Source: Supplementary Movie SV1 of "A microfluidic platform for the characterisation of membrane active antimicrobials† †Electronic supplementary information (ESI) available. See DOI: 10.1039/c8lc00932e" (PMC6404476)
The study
The authors build a microfluidic chip that makes giant unilamellar lipid vesicles, holds them one by one in traps made of PDMS microposts, and perfuses them with antimicrobial peptides. They test it with cecropin B on vesicles mimicking bacterial membranes. There are no cells.

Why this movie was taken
It is the time-lapse behind a figure showing a representative group of 14 trapped vesicles (DOPC/DOPG 3:1) in a chamber given 5 µM cecropin B. The vesicles contain the membrane-impermeable dye HPTS (50 µM), whose fluorescence is the readout of membrane integrity. The peptide solution also carries dilute HPTS (5 µM), so a faint dark blue background marks its arrival. Single panel, widefield fluorescence, 10× objective, shown in false colour (the colour scale is not given; brighter colours appear to mean more signal). The printed clock runs from 0 to 450 min; acquisition cycles were 30 s apart, but many movie frames seem duplicated, so distinct images may be about 1 min apart. Scale bar 50 µm.

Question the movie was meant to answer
Does the dye signal of each trapped vesicle change during exposure to the peptide, and if so when, how quickly, and how similarly between vesicles?

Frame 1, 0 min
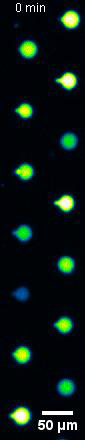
The system is a set of 14 cell-sized model membranes: giant vesicles, each a single DOPC/DOPG bilayer around an aqueous core, held between microposts in gentle flow. The DOPG gives the membrane a negative charge, like bacterial lipids, but there is no cell wall, protein, metabolism or repair, so any response must come from peptide and lipid alone. HPTS, a small, highly charged dye, cannot cross an intact bilayer, so it stays inside until the barrier fails. Cecropin B is cationic and folds into amphipathic helices on anionic membranes; in other work it disrupts them, but whether by discrete pores, transient defects or wholesale rupture is debated. Different leakage time courses could help separate these.

At the start every vesicle retains its dye against a dark surround, so the membranes are sealed and the peptide solution, with its tracer HPTS, has not detectably arrived. Vesicles of roughly 20–26 µm differ in brightness, one being far dimmer, probably because they loaded different amounts of dye or had already lost some; each must be judged against its own start. Many extend a dye-filled tip on the same side, probably where flow pushes the soft bilayer into the gap between posts, which implies some membrane tension.

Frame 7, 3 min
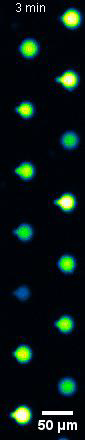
All 14 vesicles still hold their HPTS after three minutes, so their bilayers remain sealed to the dye. None has collapsed or lost its signal, and the ranking from brightest to dimmest is unchanged. The dimmest vesicle is as faint as at the start but fades no further, which makes low dye loading, or a leak that has already stopped, likelier than continuing leakage.

The surround is still dark, so the tracer dye, and presumably the cecropin B travelling with it, has not detectably reached the traps. This stretch therefore serves as a baseline without peptide rather than as evidence of resistance to it. At 3 min the vesicles look slightly softer-edged and the tips less distinct, but this happens to all of them at once together with a small common shift, so it is probably a focus change rather than swelling, relaxing tips or escaping dye.

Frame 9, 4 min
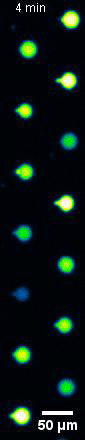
The vesicles are still sealed at 4 min: all 14 keep their HPTS, the order from brightest to dimmest is unchanged, and the faintest one has not visibly faded further. The dark surround shows no detectable tracer yet, so this minute still belongs to the baseline and says nothing about how the membranes respond to cecropin B.

The dye-filled tips are crisp again and the vesicle edges sharper, in all of them together and with a small common shift. Such a quick return supports the earlier reading that the softening at 3 min was focus, because lost dye would not come back from a dark surround. The tips therefore probably persisted throughout, with each bilayer still drawn into the gap between its posts by steady flow.

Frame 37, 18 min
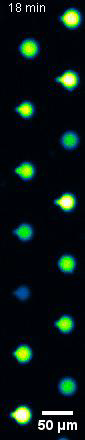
The vesicles hold their HPTS unchanged from 4 to 18 min: all 14 remain, each keeps close to its own starting brightness, and the faintest has neither emptied nor recovered. Fourteen minutes of steady signal shows that flow and confinement between the posts do not by themselves make these bilayers leak noticeably, and that repeated illumination bleaches little dye over this span. The steadiness of the faintest vesicle further favours low dye loading or an earlier, resealed leak over a persistent defect.

The surround is still dark, so tracer HPTS has not detectably arrived and the membranes have probably not yet met much cecropin B. Peptide below the tracer's visibility cannot be excluded, but if any has bound, it has not opened the bilayers to the dye. The tips persist throughout, so the pull of flow on the membranes is probably steady; their softer outline at 18 min is shared by all and again looks like focus.

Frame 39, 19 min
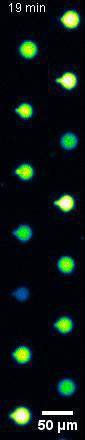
The vesicles did not visibly change between 18 and 19 min: all 14 still retain their HPTS at their own levels, including the faintest, so the bilayers remain sealed to the dye. The surround is still dark, so the tracer, and probably most of the cecropin B, has yet to reach the traps, and this minute extends the baseline rather than testing the peptide.

The tips and edges have sharpened again in all the vesicles together, with a small common shift. The slightly brighter cores of the brightest vesicles fit that refocusing, since a sealed vesicle cannot gain dye from a surround with almost none. This supports focus as the cause of the softer outlines at 18 min and suggests that each membrane kept its shape against its posts.

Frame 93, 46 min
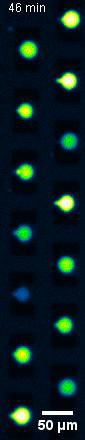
The peptide solution is now reaching the vesicles, so the baseline is ending and cecropin B exposure is probably beginning. Its tracer HPTS is just detectable around the traps by about 40–42 min and has risen to roughly a third of its eventual level by 46 min. It fills the channel fluid but leaves dark blocks beside the vesicles, probably the solid PDMS microposts that exclude it. The gradual rise suggests that the incoming front is smeared by flow and diffusion, so peptide concentration is likely still climbing.

All 14 bilayers nevertheless remain sealed: each vesicle keeps its own HPTS level, including the faintest. The prominent tips persist, although one small tip has drawn back by about 2 µm, starting before the tracer was visible, so slow mechanical settling can shorten tips without peptide. The earliest minutes of contact therefore cause no visible leakage. Cecropin B may already be binding the anionic DOPG without yet reaching a disruptive density. Alternatively, it may lag the tracer, since a cationic peptide can adsorb to chip walls or to vesicles upstream. The tracer therefore gives only an approximate start time for exposure.

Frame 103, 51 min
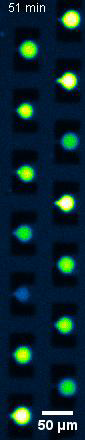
Cecropin B exposure is probably increasing: the tracer HPTS around the traps roughly doubles from 46 to 51 min, so the incoming solution is still replacing the original fluid. Every bilayer remains sealed to dye, with all 14 vesicles keeping their own signal levels, including the faintest, which loses contrast only because its surroundings brighten. If peptide is arriving with the tracer, these first minutes of rising dose have not produced visible leakage.

Some membranes do shift or reshape. Between 48 and 50 min one vesicle's body slips about 2–3 µm along its trap while the small bulb at its tip stays in place and becomes less prominent. Another in the same row has pulled in much of its small tip by about 49 min without moving. The other bodies stay put, so this is not stage drift, and dye is retained, so no main membrane has failed. A slight flow change during the solution exchange or slippage against the posts is probably enough. Peptide binding could also alter membrane area or tension, but a few vesicles changing while the fluid is being swapped cannot separate the two. The bulb might instead be a separate small vesicle.

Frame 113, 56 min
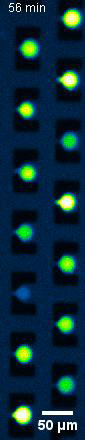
Cecropin B exposure is probably still building, as tracer HPTS in the channel fluid rises from about 60% to nearly 90% of its eventual level between 51 and 56 min. All 14 vesicle bodies keep their dye at their own levels, so each main bilayer still holds HPTS against any peptide that has arrived.

More vesicles now resettle while staying sealed. Between 54 and 55 min one in the middle of its row moves about 2 µm toward the gap between its posts, and between 55 and 56 min the last vesicle in that row moves about 4 µm deeper into its trap. With the slip a few minutes earlier, three bodies have moved during the solution exchange and none before it. A change in flow at the exchange is probably enough to explain this; peptide altering membrane area or tension could add to it. The bulb on the vesicle that slipped has shrunk to a small bump, without measurable dye loss from the body, and looks almost absent at 56 min. The tips of all vesicles soften together at that minute with a small common shift, so focus probably exaggerates the bulb's disappearance. Some small tips had already shortened over the preceding minutes in sharp focus, but the most prominent tips remain.

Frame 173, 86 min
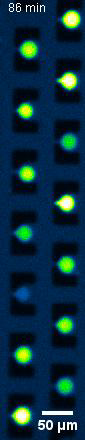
The vesicles now sit in a steady peptide solution, yet their bilayers remain sealed. Tracer HPTS in the channel fluid makes up its last tenth or so and levels off by about 62–64 min, so solution exchange is complete, although wall adsorption could still hold cecropin B below its nominal 5 µM. All 14 vesicles keep their dye near their own levels, and even the faintest stays distinguishable from its surroundings.

About 40 min have passed since the tracer became detectable without visible dye loss, so any bound peptide has not produced sustained HPTS leakage. A delay would fit peptide having to accumulate on the anionic DOPG to a critical density, but late peptide delivery would look the same.

The most prominent tips remain sharp through 86 min, so most of the shared softening at 56 min was focus. The small bulb on the vesicle that slipped is still a bump at 65 min and is then absorbed, leaving a round body by about 80 min; several small tips that shortened during the exchange stay short. Because the bodies keep their dye throughout, these rearrangements did not breach the main membranes. A bulb that dwindles over half an hour looks more like a protrusion drawing back than a separate vesicle bursting.

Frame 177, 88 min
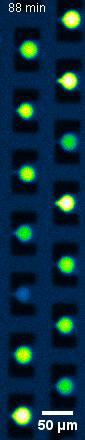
The vesicles did not visibly change between 86 and 88 min. All 14 bilayers still retain HPTS at their own levels, and tracer in the channel fluid is steady, so two more minutes in the peptide solution have brought no detectable leakage. The tips blunt slightly at 87 min and sharpen again by 88 min in all the vesicles together, with a small common shift, which again points to focus rather than membranes relaxing and being pulled out again.

The steady tracer also sets the expected endpoint. A vesicle that became fully permeable should fade toward the level of the surrounding fluid, not to black, as its dye equilibrates with the dilute HPTS outside. Even the faintest vesicle still stands above that level, so its contents have probably not equilibrated. Any cecropin B already bound is therefore still below whatever density or arrangement opens these membranes to HPTS.

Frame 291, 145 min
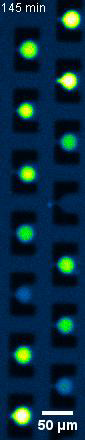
Cecropin B's effect is probably now becoming visible: about 95 min after the tracer appeared, the first vesicles lose HPTS while most keep theirs. One of the brightest changes shape first. Its sharp tip is intact at 134 min and gone at 135 min, leaving a round, still-bright body. Dimming starts at 136 min, half the excess dye is gone by 137 min, and by about 140 min its trap matches the channel fluid. Passing through intermediate levels within a roughly constant outline favours leakage through a failing bilayer over simple escape. A faint speck left in the trap moves out through the gap and lingers just beyond it, and may be a membrane remnant. The end state could be an equilibrated vesicle, a burst one or an empty trap.

The vesicle at the end of the same row starts fading at about 142 min and has lost about half its dye by 145 min, outline intact, suggesting permeabilisation without rupture. Its neighbour has just begun to fade. In the other row a vesicle draws in its tip at 140–142 min but keeps its dye.

A long lag, then loss within minutes, fits peptide building to a threshold. Tip loss just before leakage suggests that membrane area or tension changed first. The staggered onset suggests vesicles differ in tension, bound peptide or chance defect formation.

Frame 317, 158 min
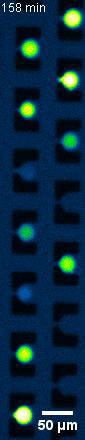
Cecropin B exposure is now probably permeabilising vesicles one after another, most of them quickly once loss starts. The vesicle that had begun to dim loses most of its HPTS by 147 min and matches the channel fluid by about 152–154 min, and the one at the end of its row fades out by 150 min. In the other row, a vesicle stays bright through 150 min, dims slightly at 152 min, is at about half its excess by 154 min with its round body intact, and is nearly level with the fluid by 158 min. As this vesicle empties, a small dye-filled taper reappears in its trap gap, so slack membrane is probably being drawn back into the gap while the body still stands.

Dye would cross a vesicle this size in under a second if the membrane burst, so minutes-long fading implies a standing bilayer with limited openings. Loss takes about 4–8 min in these. The next vesicle in that row, which had already lost its tip, starts to fade only at about 151 min and has lost just a quarter by 158 min, so leak rates differ.

A sealed vesicle sits between emptied ones, and the faintest keeps nearly all its dye, so neither position nor dye content alone sets the timing. Differing peptide build-up or chance defect formation could.

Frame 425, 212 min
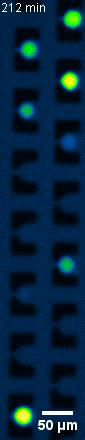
Exposure to cecropin B has now probably made every remaining bilayer leaky, at very different rates. One bright vesicle starts losing dye at about 159 min, has lost half by 167 min, is almost level with the fluid at 176 min and indistinguishable from it by 185 min. Another, already partly faded, takes until about 203 min to equilibrate, and one in the other row dims from about 160 min through the rest of the interval, ending faint but round.

Four other vesicles enter a gradual decline between about 165 and 180 min, and by 212 min keep roughly 40–60% of their excess dye. The two brightest, whose tips shrink away over the same period, start last, at about 185 min, and still hold about three-quarters or more. Bleaching alone fits poorly after such a long steady baseline. The faintest vesicle has also been sinking since about 160 min and is now near fluid level, so its barrier probably no longer holds.

In general the vesicles that fail first empty fastest, and the later ones leak slowly. Several slow leaks steepen over tens of minutes, as if openings accumulate gradually. Slow fading with outlines intact suggests few, small or short-lived openings; faster loss suggests more or larger ones. Dye release alone cannot distinguish stable pores from transient defects.

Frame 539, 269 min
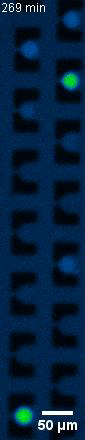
Exposure to cecropin B now probably has every remaining bilayer leaking slowly, with no sudden collapse. Between 212 and 269 min, HPTS signal falls progressively in all the vesicles still above fluid level. Four that were intermediate to bright, including those at the heads of both rows, end only modestly above the fluid, while two already faint ones nearly merge with it. The two brightest continue the decline they had begun, from about three-quarters or more of their excess to a little over a third, so no vesicle resists completely, although their loss lags well behind the others'. One vesicle that started nearly as bright falls much faster, to about an eighth, so a large dye load does not by itself protect.

The bodies stay round and similar in size, which argues for standing membranes that pass dye rather than rupture. By a rough diffusion estimate, losing about two-thirds of the dye from a vesicle this large over half an hour needs only some tens of square nanometres of open area on average. A few small pores or brief, recurring defects could provide it. Bleaching may contribute, but the steady early baseline and unequal declines make it an unlikely main cause.

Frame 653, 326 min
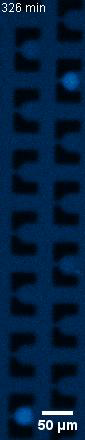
Cecropin B's slow leakage now reaches its late stage: the two long-lasting vesicles lose much of their remaining HPTS, and one weaker vesicle suddenly leaks faster. The vesicle at the head of one row had been fading gently, but at about 275 min its loss becomes several times quicker, and it merges with the fluid by about 295 min, its outline round while it remains visible. Its membrane probably gained new or larger openings hours into exposure. Its neighbours show no such change, so a shared flow or focus event is unlikely. The vesicle at the head of the other row and one further back keep fading slowly and are only just distinguishable by 326 min.

The two brightest dim smoothly and almost in step from 269 to 326 min, ending about as bright as the next brightest were at the start of this interval. They sit far apart in the group, so their similar course probably reflects similar membranes and bound peptide rather than a local flow event. Their bodies stay round and near constant in size, and one keeps a short taper into its trap gap, so its earlier tip loss was probably incomplete. Gradual loss without a step in these two fits many small or brief openings in standing bilayers. The fluid signal is steady and emptied traps stay level with it, supporting dye exchange over bleaching.

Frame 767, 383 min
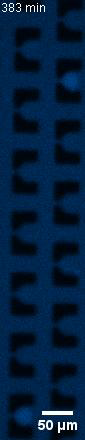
Cecropin B's slow leakage is now close to completion, with the last two vesicles losing most of their remaining HPTS excess over the fluid. Both dim smoothly from 326 to 383 min, from about 15% to about 6% of their excess before leakage, and end only modestly above channel level. They remain almost equally bright throughout, so two membranes far apart in the group still leak at nearly the same rate. Of the two weaker vesicles just visible at 326 min, the one at the head of its row merges with the fluid by about 355–365 min and the other some 20 min later.

The two survivors stay round and similar in size, and one keeps its taper, so their bilayers probably still stand. Passing through every intermediate level marks this as gradual leakage from each vesicle, not all-or-none emptying. It also suggests that openings remain few or brief even after hours of exposure. Where dye has equilibrated, HPTS no longer shows whether an intact vesicle remains in the trap.

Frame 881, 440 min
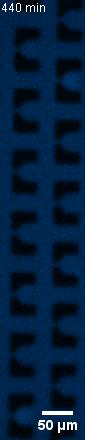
Cecropin B's leakage has almost run its course: the last two vesicles give up most of their remaining HPTS excess, and every other bilayer has let its dye equilibrate with the channel fluid. Both keep fading smoothly from 383 to 440 min and end only some 2–3% of their original excess above the fluid. The one at the end of its row is now slightly the fainter, but both remain just detectable. The other is clear enough to show that it is still round and similar in size, which suggests a standing membrane to the last, with no burst-like step.

The loss becomes shallower as the contents near the fluid level, as expected when a shrinking concentration difference drives dye out through persistent or recurring openings. The excess falls by a roughly constant proportion, about two-thirds each hour, as it has done since about 240 min, so the total open area in each membrane has probably stayed fairly steady for hours. This rate is approximate because the false-colour scale is not given. Emptied traps settle at the steady fluid level and not below it, which favours exchange over bleaching.

Under nominally the same dose, complete loss thus ranges from about 140 min to beyond 440 min, probably reflecting differences in bound peptide, membrane tension or chance defect formation.

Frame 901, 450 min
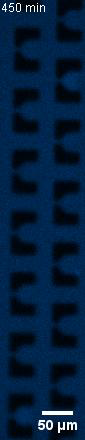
The membranes end the movie near dye equilibrium, and little visibly changes from 440 to 450 min. Two vesicles still hold slightly more HPTS than the channel fluid: one keeps a clear round outline, while the one at the end of its row is fainter but still just detectable. The other traps match the fluid. Any further fading is no larger than frame-to-frame noise, as expected when little concentration difference remains to drive dye out.

Overall, sealed vesicles held their dye for roughly 95 to 140 min after the tracer appeared, then began to leak one after another, some emptying within minutes and others over several hours. That pattern fits cecropin B accumulating on anionic bilayers until small or recurring openings form, with rates set by each membrane. The link to peptide rests on timing, since this movie has no peptide-free control over the same hours. HPTS also cannot show whether the equilibrated vesicles still stand, or whether stable pores or transient defects let the dye through.

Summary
Each giant vesicle is a single anionic bilayer with no wall, metabolism or repair, so its HPTS signal reports only whether the membrane is sealed. All 14 vesicles held their dye with the surround dark until about 40 min. Tracer HPTS, and presumably cecropin B, became detectable at about 42 min, was near its plateau by 56 min and level from about 62 min. During this exchange three bodies resettled in their traps and several small tips shortened, without dye loss. The bilayers then stayed sealed for roughly another 75 min or more. At 135 min one of the brightest vesicles lost its tip, began dimming a minute later and reached the fluid level by about 140 min. Others followed one by one, some emptying in 4–8 min and others over tens of minutes to hours; all were leaking by about 185 min. One slow leaker sped up abruptly at about 275 min. By 269 min only two remained bright, and these faded smoothly until both were just above the fluid at 450 min. The lag and gradual loss fit peptide accumulating on the membrane until few, small or brief openings form. Many bodies stayed round while fading, so wholesale rupture is unlikely for them.

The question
The movie answers this clearly for dye signal and only partly for cause. Every vesicle's signal changes: all are stable at 0, 19 and 88 min, the first loss begins at 136 min and the last at about 185 min, most are near fluid level by 269 min, and almost all by 450 min. The response is shared but its timing is not. Loss takes from about 3 min to more than four hours, and in general the first to fail empty fastest. The two slowest lose about two-thirds of their remaining excess each hour from about 240 min on. The faintest vesicle starts to fade at about 160 min but is least certain because it has little contrast above the fluid. The false-colour scale makes rates approximate. Without a peptide-free control over the same hours, the link to cecropin B rests on timing, and the movie cannot separate stable pores from transient defects.

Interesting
First, similarly bright, tipped vesicles meet opposite fates: one empties by 140 min, while two outlast all others. Dye load therefore does not set lifetime. Differences in bound peptide, tension or lamellarity might. I am confident of the pattern, not the cause. In later work on a related chip with the same lipids and dye, some other peptides gave lags that shortened with dose and others gave leakage at scattered times (PMC9280716), so repeating this at several doses, with labelled peptide and a membrane dye, would help.

Second, membrane shape can change before dye is lost. One vesicle lost its tip about a minute before it began to dim, and another about 10 min before. A small bulb on a third was drawn in between 48 and 80 min, long before its leakage, and a taper reappeared as it emptied. Peptide might alter membrane area or tension, but flow could contribute: one small tip shortened before tracer was visible. Confidence is low. Peptide-free perfusion and aspiration at fixed tension would help.

Third, slow fading passes through intermediate levels with round outlines, implying a tiny average open area, some tens of square nanometres. The steady proportional loss in the two survivors suggests a stable open area, whereas the vesicle that sped up at 275 min shows that openings can also grow late. Gradual leakage is fairly certain; its mechanism is not. Adding differently sized dyes, including a second one after equilibration, would gauge opening size and show whether openings persist or reseal.

